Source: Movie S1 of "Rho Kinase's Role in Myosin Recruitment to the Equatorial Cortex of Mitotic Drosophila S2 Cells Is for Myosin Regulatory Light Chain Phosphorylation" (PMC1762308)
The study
The authors work with cultured Drosophila S2 cells and ask whether phosphorylation of the myosin II regulatory light chain (RLC) at threonine 20 and serine 21 matters for where myosin II is found during mitosis and for cell division. They express GFP-tagged RLC versions (wild-type, non-phosphorylatable or phospho-mimic) written with altered codons, so that double-stranded RNA removes only the cell's own RLC.

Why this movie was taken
It is the wild-type version of the experiment, against which the mutant versions are compared. The cells stably express wild-type RLC-GFP (RLC-T20S21-GFP, green, reports myosin II light chain) and mRFP-alpha-tubulin (red, microtubules). They were treated with dsRNA for 5 days to deplete endogenous RLC. Single panel, live widefield epifluorescence, 100x objective, one image every 20 s, 40 frames (about 13 min), filming starting around metaphase. No clock or scale bar is visible in the frames supplied.

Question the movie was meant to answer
When the only RLC left is essentially the tagged wild-type form, where is it in the cell over the course of mitosis, and what does the cell's shape do?

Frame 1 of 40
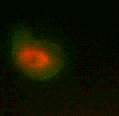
This is a single Drosophila S2 cell in mitosis, a system in which a microtubule spindle segregates chromosomes and then tells the cortex where to divide. Myosin II does the mechanical work: its heavy chains, each carrying an essential and a regulatory light chain (RLC), assemble into bipolar filaments that pull on actin. In other work, Rho1 and Rho kinase promote RLC phosphorylation at T20/S21, switching on motor activity and filament assembly, and spindle signals through Pebble (Ect2) focus active Rho1 at the equator. With endogenous RLC depleted, most of the cell's myosin II should depend on the tagged wild-type RLC, so this cell tests whether that protein localises normally and supports division.

The cell is around metaphase: mRFP-tubulin is packed into a compact, short spindle with a dimmer middle, probably where the unlabelled chromosomes exclude microtubules. RLC-GFP is mostly spread through the cytoplasm, with only a faint, patchy rim at the cell edge and no equatorial band, so the division signal has apparently not yet acted on myosin. Widefield blur could hide a thin cortical layer. The cell body is broadly rounded, but a spindle-free, RLC-containing lobe bulges from one side, perhaps a bleb or part of a neighbour.

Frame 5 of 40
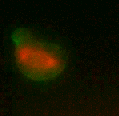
The cell has probably entered anaphase. Over about 80 s its spindle lengthens by roughly a third, mRFP-tubulin concentrates toward two separating poles, and the dim middle fills in and evens out. Chromosomes leaving the metaphase plate as the poles move apart would explain this, although they are unlabelled and a spindle tilting into focus could contribute.

Myosin II responds locally first. RLC-GFP builds up as a streak along the outer edge of the lobe, where it meets the cell body near one pole, then condenses into a brighter patch as the lobe becomes smaller and more compact. In blebs of other cells, actin and myosin reassemble beneath the membrane and pull it back; that probably happens here, making a bleb more likely than a neighbour. The tagged RLC can therefore apparently be recruited to the cortex. The faint rim beside the spindle midzone does not yet form a distinct equatorial band, and no furrow indents the cell.

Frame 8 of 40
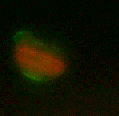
The division signal has now probably reached the cortex, and myosin II is gathering at the future cleavage site. Within 60 s, RLC-GFP goes from a faint rim to a thin, sharp arc on the side of the cell away from the lobe, level with the middle of the spindle. The opposite equatorial edge gains only a weak patch, and RLC-GFP is scarce around the pole farther from the lobe. The ring is therefore assembling unevenly, or its far side is out of focus. Local Rho1 activation probably captures myosin here, although inward cortical flow could contribute. The cortex under the arc flattens slightly, but there is no clear furrow.

The spindle lengthens by about another fifth, nearly spanning the cell, supporting anaphase. Its bright poles dim by about a third while the cell's total tubulin signal falls by less than a tenth, so most of the tubulin is redistributed rather than bleached, probably as microtubules near the poles disassemble and reorganise into a broader array. On the persisting lobe, RLC-GFP shifts from the base to the tip, consistent with cortex rebuilding beneath a bleb.

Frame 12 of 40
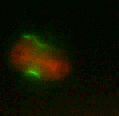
Myosin II has begun to constrict the cell, so cytokinesis is under way. Over 80 s, the first RLC-GFP arc moves inward, leaving the cortex of both future daughters bulging on either side. The RLC-GFP standing out along this arc roughly triples while the arc shortens only slightly overall, its brightest core shortening most. Compaction of filaments sliding actin cannot by itself add that much myosin, so recruitment from the cytoplasm or inflow from neighbouring cortex probably dominates, with compaction in the core. On the opposite side, RLC-GFP gathers more slowly into a weaker line in the notch beside the lobe. Myosin now marks both sides of the equator, and the distance between them falls by roughly an eighth: an uneven but two-sided furrow.

The lobe sinks into the adjoining daughter while RLC-GFP sharpens at its tip, further supporting a retracting bleb. The cell lengthens along the spindle axis as its middle narrows. mRFP-tubulin spreads through both halves but remains as a narrower bridge between them, consistent with late anaphase microtubules being gathered into a central spindle. The poles stay poor in myosin.

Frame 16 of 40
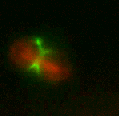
The contractile ring is closing faster: the gap between the furrow edges, which narrowed only slightly over the previous 80 s, now falls by about 40%, a little more in each successive 20 s. RLC-GFP stays on the leading edges throughout. The first arc folds into a sharp V as it cuts inward, while the weaker opposite line now moves inward too and forks along the shoulders of both daughters. The tagged RLC therefore appears able to support strong constriction, though traces of endogenous RLC may remain.

The bright RLC-GFP patch from the lobe does not simply disappear with retraction. It brightens and moves around its daughter toward the furrow, nearly joining it. Cortical flow toward the tense equator probably carries it, although local loss and new recruitment could look similar.

Between the furrow edges, mRFP-tubulin is drawn into a continuous bundle. It narrows by about a quarter and brightens until the midzone is almost as tubulin-rich as the halves it joins. The microtubules are therefore being gathered rather than cut, as expected when a closing ring squeezes a central spindle. RLC signal over the bundle may be blur from ring regions above and below focus.

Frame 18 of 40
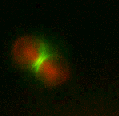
The furrow has ingressed almost completely, and myosin II now spans the whole division plane. Within 20 s, RLC-GFP from the V and the opposite fork joins into a continuous band. Over the next 20 s, the band tightens and resolves into two bright parallel lines running between the daughters. These are probably the two furrow walls, one per daughter, pressed together with myosin on each, although ring regions slightly above and below focus could look similar. A narrow mRFP-tubulin bundle runs straight through the band and is about as bright there as in the daughters, so a central spindle still joins them and separation is not sealed.

The lobe-derived RLC-GFP patch loses its compact focus and fades to a haze beside the furrow. It barely advances as a unit, so local disassembly, spreading or defocus now seems as likely as the flow I favoured earlier. The daughters become rounder, and their tubulin masses stay close together, so ring constriction rather than further pole separation probably drives this step.

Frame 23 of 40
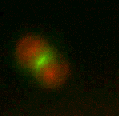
The contractile ring has passed its fast phase, and the central spindle through it loses its clear outline while myosin II stays in place. The two parallel RLC-GFP lines merge within the first 20 s, and the flared end of the band draws in. Over the next 80 s the merged band softens and its peak dims by nearly a fifth, but its length hardly changes and the RLC-GFP in and around it falls by less than a tenth. Most of the myosin has therefore not left the division plane; local spreading or slight defocus explains the haze better than wholesale disassembly, and the lost double line could also be blur rather than two walls fusing. In other work, the closed ring matures into a midbody ring that still contains myosin (PMC7575755); this band may be its precursor.

The mRFP-tubulin bundle seen through the furrow is still traceable for the first 20 to 40 s, then dims and broadens as tubulin shifts into a focus in each daughter. These foci move roughly half as far apart again. One peaks first and begins to fade, while the other persists. They could be microtubules regrowing around centrosomes or the outer ends of the central spindle. With the bridge no longer resolved, abscission cannot be judged. The daughters are round and pressed together, and neither shows the furrow regressing.

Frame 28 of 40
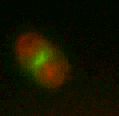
The division plane holds its myosin II while the daughters change little. Over 100 s the RLC-GFP patch becomes blunter, broader and about a sixth dimmer at its peak, but the RLC-GFP in and around it falls by only about a tenth. The whole-cell RLC-GFP signal does not fall and the outline of the pair also softens, so defocus explains most of this, with little sign of bleaching or of myosin leaving the ring. Some spreading into neighbouring cortex remains possible.

The two daughters now differ in their microtubules. In one, the compact mRFP-tubulin focus fades into a broad mass, and tubulin becomes relatively stronger on the side away from the division plane. In the other, a compact focus persists near the cell centre, so an organised array, perhaps centrosomal, remains there. The first change would fit an interphase-like array beginning to form, although a daughter tilting out of focus could look similar.

The notches between the daughters look shallower, probably through the same blur or because the cells flatten against each other. Partial furrow relaxation cannot be excluded, and no bridge is resolved to show whether they remain connected.

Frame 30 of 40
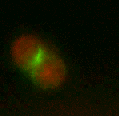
Myosin II remains concentrated at the division plane. Over 40 s, mostly in the last 20 s, the blunt RLC-GFP patch sharpens into a narrower, brighter line and swings by roughly 10 to 15 degrees. The RLC-GFP in and around it stays the same, so the line gains sharpness rather than myosin. The daughters shift together over the same interval, and the simplest reading is that the pair rolls or settles and presents a flat myosin layer closer to edge-on and in focus. Compaction of myosin already there is possible, but new recruitment is not supported.

A faint RLC-GFP tail now runs from the line along the adjoining cortex of the daughter with the denser tubulin mass. Myosin may be spreading into that cortex, or a layer already there may have come into focus. mRFP-tubulin keeps its unequal distribution in the two daughters, and the furrow shows no clear regression.

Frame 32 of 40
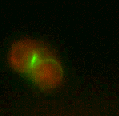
Myosin II at the division plane is drawn into a tighter line while also marking the cortex of one daughter. Over 40 s the RLC-GFP line shortens by about a third, narrows, and its core brightens by about a quarter, yet the RLC-GFP in and around it stays the same. Late tightening of the closed ring would do this, but a flat layer turning edge-on and into focus would too, and the line keeps swinging as the pair rolls. Either way, the tagged RLC stays at the division site.

A thin RLC-GFP arc emerges faintly within 20 s, then sharpens. It runs from the line around the daughter with the denser tubulin mass, outlining where it meets its sister and part of its free edge. Myosin may be returning to the cortex as this daughter exits mitosis. However, the tail on its opposite side fades as the arc appears, and the sister pivots around it, so rolling probably reveals existing cortex; that makes the spreading I suggested for the tail less likely. Tubulin from the sister extends beyond the arc, suggesting that the daughters overlap. A faint, rounded tubulin-poor area in the sister could be a re-forming nucleus, though chromosomes are unlabelled. There is no clear furrow regression.

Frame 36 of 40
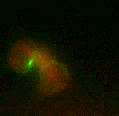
A microtubule band begins to appear between the daughters as they shift apart and the myosin II line shrinks beside it. The RLC-GFP line's core shortens by about a third at constant brightness, leaving faint tails along the adjoining surfaces, and the RLC-GFP in and around it falls by roughly a sixth. This fits late ring compaction with myosin leaving its edges, although tilt could also foreshorten a flat layer.

The daughter with the denser tubulin mass moves away from the line, opening a notch beside it, probably by rolling or beginning to spread. Its cortical RLC-GFP arc first separates from the line, then breaks up and largely disappears within the last 20 s. Such an abrupt loss favours a change in orientation or focus over disassembly.

In the same 20 s, mRFP-tubulin that had filled both daughters diffusely gathers into a broad, elongated band running from one daughter into the other past the inner end of the line. A microtubule bundle coming toward focus is more likely than simple overlap of two cytoplasms, which would not concentrate tubulin along one axis. It may be the central spindle seen during furrowing, hidden since by the pair's orientation. RLC-GFP haze spreads from the line toward this band, so myosin may lie around it too. The band argues that the daughters are still connected, although it is not yet sharp enough to be sure.

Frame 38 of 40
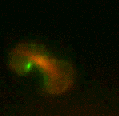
The daughters appear joined by a bundle of microtubules, and myosin II now resolves into two pools: one at the notch and a weaker one on the bundle. Over 40 s, the RLC-GFP line shortens to a small oval spot that stays with one daughter. RLC-GFP haze, continuous from the line to the bundle halfway through, breaks up, leaving a separate faint focus over the brightest part of the bundle.

The mRFP-tubulin band narrows to less than half its width and brightens by about half, mostly in the last 20 s, into a rod reaching from one daughter into the other. Tubulin is gathered or turned into focus along one axis, so this is probably the central-spindle bundle rather than overlapping cytoplasm, although two interphase arrays could still contribute.

A closed ring should encircle such a bundle. The faint RLC-GFP focus on it could be that ring coming into focus. The brighter spot to one side could then be furrow cortex or part of the ring at another depth. A furrow partly reopened around an off-centre remnant is also possible, but nothing requires it. Abscission looks unlikely so far. The notch widens as the daughter with denser tubulin shifts farther away, its notch-facing edge carrying faint RLC-GFP.

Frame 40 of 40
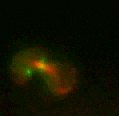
The daughters now appear joined by a midbody-like bridge, with myosin II at its centre. Over 40 s the mRFP-tubulin bundle narrows and brightens a little further, while RLC-GFP on it rises by about half to a compact focus across its middle, with tubulin-rich segments on either side. This is the arrangement expected when a closed ring encircles a compacted central spindle and matures into a midbody ring, which in other work retains myosin (PMC7575755). The bridge may still be turning into focus rather than newly tightening.

The off-centre RLC-GFP spot dims by about a third and stays with one daughter at the notch, so the focus on the bridge is the better candidate for the midbody-ring precursor; the spot may be a detached ring fragment or cortical myosin. Furrow reopening also looks less likely.

A tubulin focus brightens at the far end of the daughter with denser tubulin, perhaps a centrosomal array. Abscission is not seen. Overall, tagged wild-type RLC moved from cytoplasm to equator, stayed with the closing furrow, and remained at the division site while the cell constricted into two connected daughters.

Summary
Anaphase spindle signals direct myosin II to the equatorial cortex, where its filaments pull on actin and pinch the cell in two. At 0 s, around metaphase, RLC-GFP was mostly cytoplasmic. The spindle had lengthened by 80 s. By 140 s, RLC-GFP formed a thin arc at one equatorial edge, with a weaker patch opposite. A two-sided furrow was constricting by 220 s, with roughly three times as much RLC-GFP in the leading arc. The gap between its edges fell by about 40% between 220 and 300 s as the ring gathered the microtubules into a narrow, bright central bundle. Myosin spanned the division plane around that bundle by about 340 s, roughly 200 s after the arc appeared.

Myosin then persisted at the division site. Its softening at 440–540 s was mostly defocus: RLC-GFP around the plane fell only slightly, and a sharp line returned by 580–620 s without any gain in RLC-GFP. The bundle also lost its outline, then a tubulin band between the daughters came back into view from 700 s as they shifted apart. By 740 s RLC-GFP had resolved into a shrinking spot at the notch and a fainter focus on the bundle. At 780 s the bundle looked like a midbody bridge, with RLC-GFP across its middle and the spot off to one side. Abscission was not seen.

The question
The movie answers this clearly for furrowing and partly for the stages before and after. Tagged wild-type RLC is mostly cytoplasmic with a faint rim at metaphase (frame 1), gathers at the equator (frames 8–12), follows the closing furrow (frames 16–18), and remains at the division site (frames 23–40). The cell changes from rounded with one lobe, to elongated and pinched, to two round daughters joined by an apparent bridge. Widefield blur could hide a thin metaphase cortical layer, and tilt obscures late ring changes. Depletion of endogenous RLC is not shown, and this one cell, without its mutant counterparts, cannot tell whether T20/S21 phosphorylation is required.

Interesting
1. The furrow starts unevenly: one RLC-GFP arc leads and the opposite side follows, staying weaker until they meet (frames 8–16). Off-centre spindle signalling or substrate contact could cause this. I am fairly sure of the asymmetry, less of its cause. Confocal stacks with a Rho1 activity or Pebble marker would test it.

2. A lobe near one pole recruits myosin before a distinct equatorial band forms, then shrinks (frames 5–12). It is probably a retracting bleb that relieves polar pressure, with moderate confidence. Membrane and actin markers, plus local ablation or Rho kinase inhibition, would test this.

3. Myosin ends in two places: a spot at the notch and a focus on the bridge (frames 38–40). In the companion phospho-mimic movies a late RLC focus sits on a tubulin bridge, so the bridge pool is the likelier midbody-ring precursor. The spot may be a shed ring fragment or cortical myosin. Confidence is low for the spot because the daughters rotate. Longer three-dimensional imaging with anillin or septin markers would show which pool matures into the midbody ring.

